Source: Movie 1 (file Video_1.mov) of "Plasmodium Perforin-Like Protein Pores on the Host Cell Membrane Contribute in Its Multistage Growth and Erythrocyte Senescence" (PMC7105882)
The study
The authors express in E. coli the conserved central MACPF domain of the P. falciparum perforin-like proteins PfPLP1 (rPMD1) and PfPLP2 (rPMD2), apply it to human erythrocytes, and test small-molecule inhibitors (C01, C02) designed against it.

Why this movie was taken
To watch live how uninfected erythrocytes respond to a low, sublytic dose of the protein. Cells were loaded with Fluo-4 AM (green, brighter when intracellular calcium rises), placed in coverslip-bottom dishes and filmed at 37°C on a confocal microscope (100X, 1.4 NA), DIC in grey with fluorescence overlaid, in a single panel. The methods give 1 frame per second, protein added after about 30 s of recording, 10 min in total; the file's playback timing may differ. No clock or scale is stated. This appears to be the movie without inhibitor, most likely rPMD2 (50 ng); the text also mentions rPMD1 (1 µg), and the file carries no descriptive caption.

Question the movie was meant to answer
Do calcium signal and cell shape change in erythrocytes exposed to the protein, and if so when and in which cells?

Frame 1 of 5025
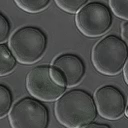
Human erythrocytes have no nucleus or internal calcium stores, so their free calcium depends almost entirely on the plasma membrane. From other work, the calcium pump PMCA holds it at or below roughly 100 nM against millimolar plasma levels, while a spectrin-actin skeleton under the bilayer maintains the flexible disc. A membrane pore would let calcium run down that gradient. Sustained entry can open Gardos potassium channels, causing loss of KCl and water, and can activate scramblase and calpain, which disturb lipid asymmetry and the skeleton. The experiment asks whether a sublytic dose of the parasite's MACPF domain, which is expected to insert pores, triggers such a response without bursting the cells.

By the stated protocol, this frame should precede protein addition. Most cells are at rest: their outlines are smooth and rounded, without spicules, their haemoglobin-filled bodies keep DIC contrast, and Fluo-4 is barely detectable. The cell lying partly across a neighbour in the centre, and one at the left edge, already have a modestly higher signal. That could mean higher resting calcium, perhaps in older or stressed cells, or simply better dye loading, because Fluo-4 is not ratiometric. Each cell must therefore be judged against its own baseline.

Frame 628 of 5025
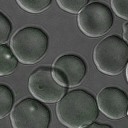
The erythrocytes show only a small, slow gain in Fluo-4, not yet a clear calcium response. The signal creeps up in essentially every cell from about frame 150 and levels off around frame 500. The upper-left cell, the small cell of the overlapping pair, the large cell below it and that cell's right-hand neighbour gain most; the two large upper-right cells gain less in absolute terms, from an even lower start. Gradual filling could mean calcium entry slightly outpacing PMCA extrusion, perhaps through a few inserted pores. But the stated 30 s would put protein addition near frame 250 if the file spans ten minutes, or near frame 480 if each distinct image lasts one second. The gain begins before either, and all cells share it, so dye drift, warming or illumination is at least as likely.

The initially brighter cell of the overlapping pair also gains, though less in proportion, so its neighbours catch up with it. Its margin becomes slightly angular, possibly an early shape change, but it keeps its DIC contrast. The field makes one small, sudden jump near frame 406, which might be the dish being disturbed by the addition, though nothing marks it as such. No cell has lysed or grown spicules, so any calcium gain has not yet produced marked shrinkage or skeletal remodelling.

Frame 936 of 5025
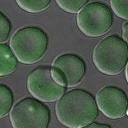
Calcium is now rising in every erythrocyte in view, and the rise begins at nearly the same moment, after a quiet stretch in which Fluo-4 stayed flat. The signal leaves its level between about frames 740 and 800 in all cells and climbs steeply by 936, so the modest gain at frame 628 was not the start of a steady build-up. Such a delayed, shared onset fits MACPF domains arriving, binding and assembling until calcium entry outruns PMCA; when the protein reached these cells is not visible, so late arrival could look the same. In other work, rabbit erythrocytes given a sublytic dose of another pore-forming toxin, E. coli alpha-hemolysin, also raised calcium slowly and then faster over tens of seconds (PMC3116868).

The speed of the climb differs between cells. The left-edge cell is brightest. The two large upper-right cells look dim, yet by 936 they have risen about sevenfold over their own earlier level, at least as much as any other. The large cell below the pair and the pair's smaller cell lag, at about three to four times theirs. Pore number, pump capacity and dye loading could each contribute.

Fluo-4 is dimmer at some cell centres, probably because the disc is thinner there. The cells keep their DIC contrast and rounded outlines, without spicules, so calcium rises before any lysis or marked shape change.

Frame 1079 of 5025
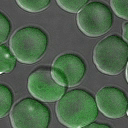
Calcium continues to build up across the field and is levelling off by the end of this interval. The slower cells now catch up: the large cell below the pair, the pair's smaller cell and the lower-left cell roughly double since 936, and the pair's larger cell nearly so. The two large upper-right cells gain only another 20-30%, because most of their rise is already behind them. The start was therefore shared, and what differs between erythrocytes is how fast each fills and how bright it becomes, probably set by pore number, PMCA capacity and dye load. The large cell's brighter flank and dim centre probably reflect disc thickness or tilt, since calcium should equilibrate across a cell within seconds.

The first clear shape change appears in the left-edge cell, already the brightest and the first to level off, before frame 1027. It draws in, pulling back from its upper-right neighbour, and by frame 1079 its smooth margin has become notched and lobed. High calcium preceding this deformation suggests Gardos-driven water loss and skeletal or lipid remodelling, although direct pore damage is possible. It retains Fluo-4 and DIC contrast, so it has not lysed. Other bright cells remain smooth, so brightness alone does not predict deformation yet.

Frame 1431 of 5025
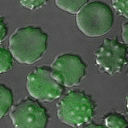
The erythrocytes are turning into echinocytes, one after another, once the steep calcium rise is over. The left-edge cell, already notched, is covered in knobs by about frame 1144, and a cell at the upper-right corner scallops soon after. The right-hand neighbour of the large cell scallops by 1196, bears spicules by 1255, then contracts into a compact body and drifts away. The large cell stays smooth until about 1255, has spicules around its rim and a few on its face by 1314, and is covered by about 1400, losing its dim centre as it rounds up, which supports the thickness explanation. The upper-left cell scallops from about 1255, and the lower-left cell and the overlapping pair crenate later.

Calcium-driven KCl and water loss, with scrambled lipids and a weakened skeleton, would produce such spicules, as would pore protein or lipid expanding the outer leaflet. Absolute brightness does not predict the order. The lower of the two large upper-right cells scallops by 1225 and becomes strongly spiculated although its Fluo-4 stays low; relative to its own earlier level, however, it had risen about ninefold, so poor dye loading is the simplest reading. Its upper neighbour had risen about eightfold, just as early, yet stays smooth, so a calcium rise alone does not set the timing; skeletal state, pore load or contact with glass could.

Fluo-4 eases back slightly in most cells between about 1100 and 1200, perhaps through extrusion or a small focus change. The crenated cells still in view retain dye and DIC contrast, so none has visibly lysed.

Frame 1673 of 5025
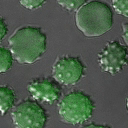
The erythrocytes advance along the echinocyte series, from scalloped disc to compact, spiculated near-sphere. The overlapping pair shows this best: both cells draw in and separate by frame 1552, the upper one exchanging its scalloped rim for fine spicules all over its surface, the lower one narrowing and becoming knobbed, partly perhaps because it tilts. In the low-Fluo-4 cell, the few long spicules give way to shorter, more crowded ones on a smaller body. This fits outer-leaflet expansion bending the membrane outward against the skeleton, probably with Gardos-driven water loss, although a disc rounding into a sphere also covers less area without losing volume.

Fluo-4 changes little meanwhile, so shape continues to evolve without a comparable further calcium rise; compact cells may look brighter simply because they are thicker. The upper-left cell lags, still mostly scalloped. The smooth upper-right cell now flattens along its margin, suggesting delay rather than resistance. The crenated cells in view keep their dye, with no visible lysis.

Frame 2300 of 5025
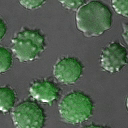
The erythrocytes keep moving through the echinocyte series, each on its own schedule. The upper-left cell, until now a scalloped disc, raises bumps on its face by frame 1882. It then draws in and buckles along a curved ridge by 1987; by 2300 its rim and ridge bear spicules while the lower part of its face is still smooth. The last smooth upper-right cell gains lobes along its lower margin by about 2060 and is scalloped by 2300, supporting delay rather than resistance. Its Fluo-4 does not rise further as this happens, so its crenation follows the early calcium rise by a long interval and needs no fresh one that the dye can show.

The most advanced cells go further: the pair's upper cell becomes nearly spherical as its spicules shrink, and the uppermost left-edge cell loses most of its visible spicules. They are probably becoming sphero-echinocytes. In other work, calcium-loaded erythrocytes shed spicule membrane as vesicles, which would favour a sphere, but none is resolved here. Osmotic swelling could also smooth them, though they do not visibly enlarge. Fluo-4 is broadly steady and retained, with no visible lysis.

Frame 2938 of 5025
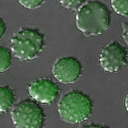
The erythrocytes continue along the echinocyte series, but more slowly, as if membrane and skeleton are settling into a new shape. The pair's lower cell changes most: its long spicules, including the prominent one on its lower flank, shrink mostly by frame 2619, leaving a smoother ovoid with fine projections. The upper cell tightens slightly and is almost smooth. Spicule membrane may be drawn back or shed as vesicles; none is resolved, so the movie cannot separate these. The upper cell does not swell, and the lower one's outline broadens by less than a tenth, which a change of tilt could explain, so osmotic rounding has little support.

Cells that began later still trail. The upper-left cell's ridge breaks up into separate bumps, starting by 2406. The last upper-right cell gains a bump on its face by then, and its marginal lobes and folds deepen as its outline draws in by a little over a tenth in area, yet it remains an early echinocyte.

Fluo-4 slips by up to about a tenth in several cells, including the pair's upper one. Bleaching, slow dye leakage, calcium extrusion or a small focus change could explain this, but the retained dye and DIC contrast show no lysis.

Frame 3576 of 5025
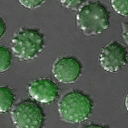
The last upper-right erythrocyte, long delayed, is now progressing from a scalloped disc toward a true echinocyte. Its marginal lobes sharpen slowly as the body draws in, then a bump appears near the middle of its face between frames 3470 and 3576, much faster than the rim changed. This fits gradual stress between bilayer and skeleton that is relieved by local buckling once a threshold is passed. A pale lobe on its lower border carries almost no Fluo-4, probably because it is a very thin fold, perhaps held to the glass. No sharp calcium rise accompanies the bump.

Cells further along change little, and always in the same direction. The upper-left cell's remaining ridge breaks into more crowded bumps, the low-Fluo-4 cell's surface projections become finer, and the pair's upper cell loses its last distinct facial bump. Their sizes hold and their Fluo-4 is broadly retained, so the response is approaching a plateau rather than lysis. No cell returns to a disc.

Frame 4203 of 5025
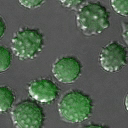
The last upper-right erythrocyte is becoming a true echinocyte while its neighbours stay near their plateau. Around the earlier central bump, more bumps sharpen across its face, mostly visible by frame 3889 and clearer by 4203, so the buckling spreads gradually after that first quick step. The upper-left cell's bumps become more evenly spaced and its marginal spicules finer. In models of echinocytes, such spacing reflects a balance between bilayer bending and spectrin stretching, which probably operates here. The late cell's pale lower fold persists, consistent with local adhesion, though the movie cannot prove it.

Fluo-4 stays broadly steady in the brighter cells. Working PMCA should clear a brief calcium load within minutes, so this suggests continued entry or impaired pumping, but near-saturated dye could hide further changes. The more advanced cells hold their size, dye and DIC contrast: the membrane damage remains sublytic, and no cell recovers its disc shape.

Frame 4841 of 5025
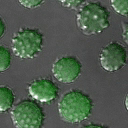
The erythrocytes have nearly stopped changing shape, and they have settled at different stages of the echinocyte series. The late upper-right cell keeps the same coarse bumps, marginal lobes and pale fold, so the buckling that was spreading across its face has slowed sharply. Delay alone may therefore not explain its difference; a smaller pore load or adhesion to the glass could also hold it at an earlier stage. The upper-left cell likewise keeps its spicules. Only slight smoothing continues in the low-Fluo-4 cell, whose facial bumps become fainter while a few marginal spicules remain, without visible swelling.

Fluo-4 recovers by roughly 5-10% in several cells, including the upper-left cell and the pair's upper one. Bleaching or leakage alone could not give signal back, so part of the earlier slip was probably focus or a real small change in calcium. The cells followed here keep dye and DIC contrast, so none has visibly lysed.

Across the movie, calcium rises before crenation in every cell followed, including the dim ones, which rose at least as much relative to their own starting level. The delay from calcium rise to crenation nevertheless varies widely, so calcium entry is a plausible driver, not a proven sole cause; calcium-free and protein-free controls would be needed to separate it from direct membrane insertion or glass effects.

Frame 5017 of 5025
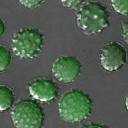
The erythrocytes show no clear further change: each holds the echinocyte stage it had reached, and the differences between cells persist. The late upper-right cell keeps its coarse bumps, marginal lobes and pale lower fold, the upper-left cell its crowded spicules, and the pair's upper cell its near-smooth sphere. The slight smoothing of the low-Fluo-4 cell does not measurably continue, and its few marginal spicules remain.

Steady shape with retained Fluo-4 suggests that bilayer and skeleton are near mechanical balance, and that calcium entry and extrusion may be balanced too, although saturated dye or exhausted pumping would look the same. Constant size and DIC contrast argue against progressive swelling toward lysis. No cell begins to recover its disc, so the damage has not visibly been repaired by the end, but the movie cannot show whether it is permanent or whether lysis would follow later.

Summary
Human erythrocytes keep free calcium low by pumping it out with PMCA, while a spectrin skeleton maintains the disc. Here most cells began smooth with faint Fluo-4. After a small early drift that levelled off by about frame 500, calcium signal rose in every cell in view, starting together between about frames 740 and 800 and levelling off by about 1050-1100. The file holds about 314 distinct images: at the stated one per second this is roughly 46-70 s in a five-minute record, or 90-130 s if the file spans ten minutes. Shape followed cell by cell: the bright left-edge cell became lobed by 1079 and knobbed by 1144, others grew spicules between about 1160 and 1550, the upper-left cell scalloped from about 1255 but spread spicules over its face only around 1880-2400, and the last upper-right cell scalloped from about 2060 and gained most facial bumps after 3500. Advanced cells rounded, and their spicules shortened. By 4841-5017 each had settled at its own stage, with Fluo-4 broadly retained, no visible lysis and no return to a disc. Pore-driven calcium entry, with bilayer and skeletal remodelling, plausibly explains this sequence; pores, potassium loss and lipid scrambling were not observed.

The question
Yes, both change, and calcium first. Fluo-4 rises about six- to ninefold over each cell's own earlier level, in all cells and with a shared onset. The left-edge cell, the overlapping pair and the large cell below end brightest; the two upper-right cells stay dim but rise as much in proportion, so they probably carry less dye. Marked deformation comes after the rise: frames 1079-1431 show the first crenation, 1673-2300 its spread, and 3576-5017 the late cell and the plateau. All the cells followed in view eventually crenate or round up.

The movie answers when and in which cells clearly, but cause only partly. Protein addition is not marked, no protein-free control is identified, and Fluo-4 is not ratiometric. The paper's two other movies, whose conditions are not stated in the files and which may be the inhibitor runs, show no comparable Fluo-4 rise and no general crenation; this argues weakly against glass or filming as the sole cause.

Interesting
1. The delay from calcium rise to crenation varies widely. The two dim upper-right cells fill at nearly the same time and by a similar proportion, yet the lower scallops by 1225 and the upper stays smooth until well after 1431. Pore load, skeletal state, cell age or adhesion could set the delay. The mismatch is clear, its cause is not. Test with a ratiometric dye, labelled protein to count bound molecules, and calcium-free medium.

2. The rounded cells keep roughly 70-85% of their original diameter. A typical disc rounding to a full sphere at constant volume would reach about 70%, so crenation may need little water loss, and the larger ones are probably not full spheres. Confidence is moderate to low, since volume is not measured. Test with volume imaging and a Gardos blocker such as senicapoc.

3. Spicules shorten without clear swelling or recovery (2300-5017), suggesting vesicle shedding or membrane retraction. The shortening is clear; shedding is a guess. Test with a membrane dye, vesicle counts, and calcium chelation or protein washout. Annexin V would also show whether lipid scrambling accompanies it.

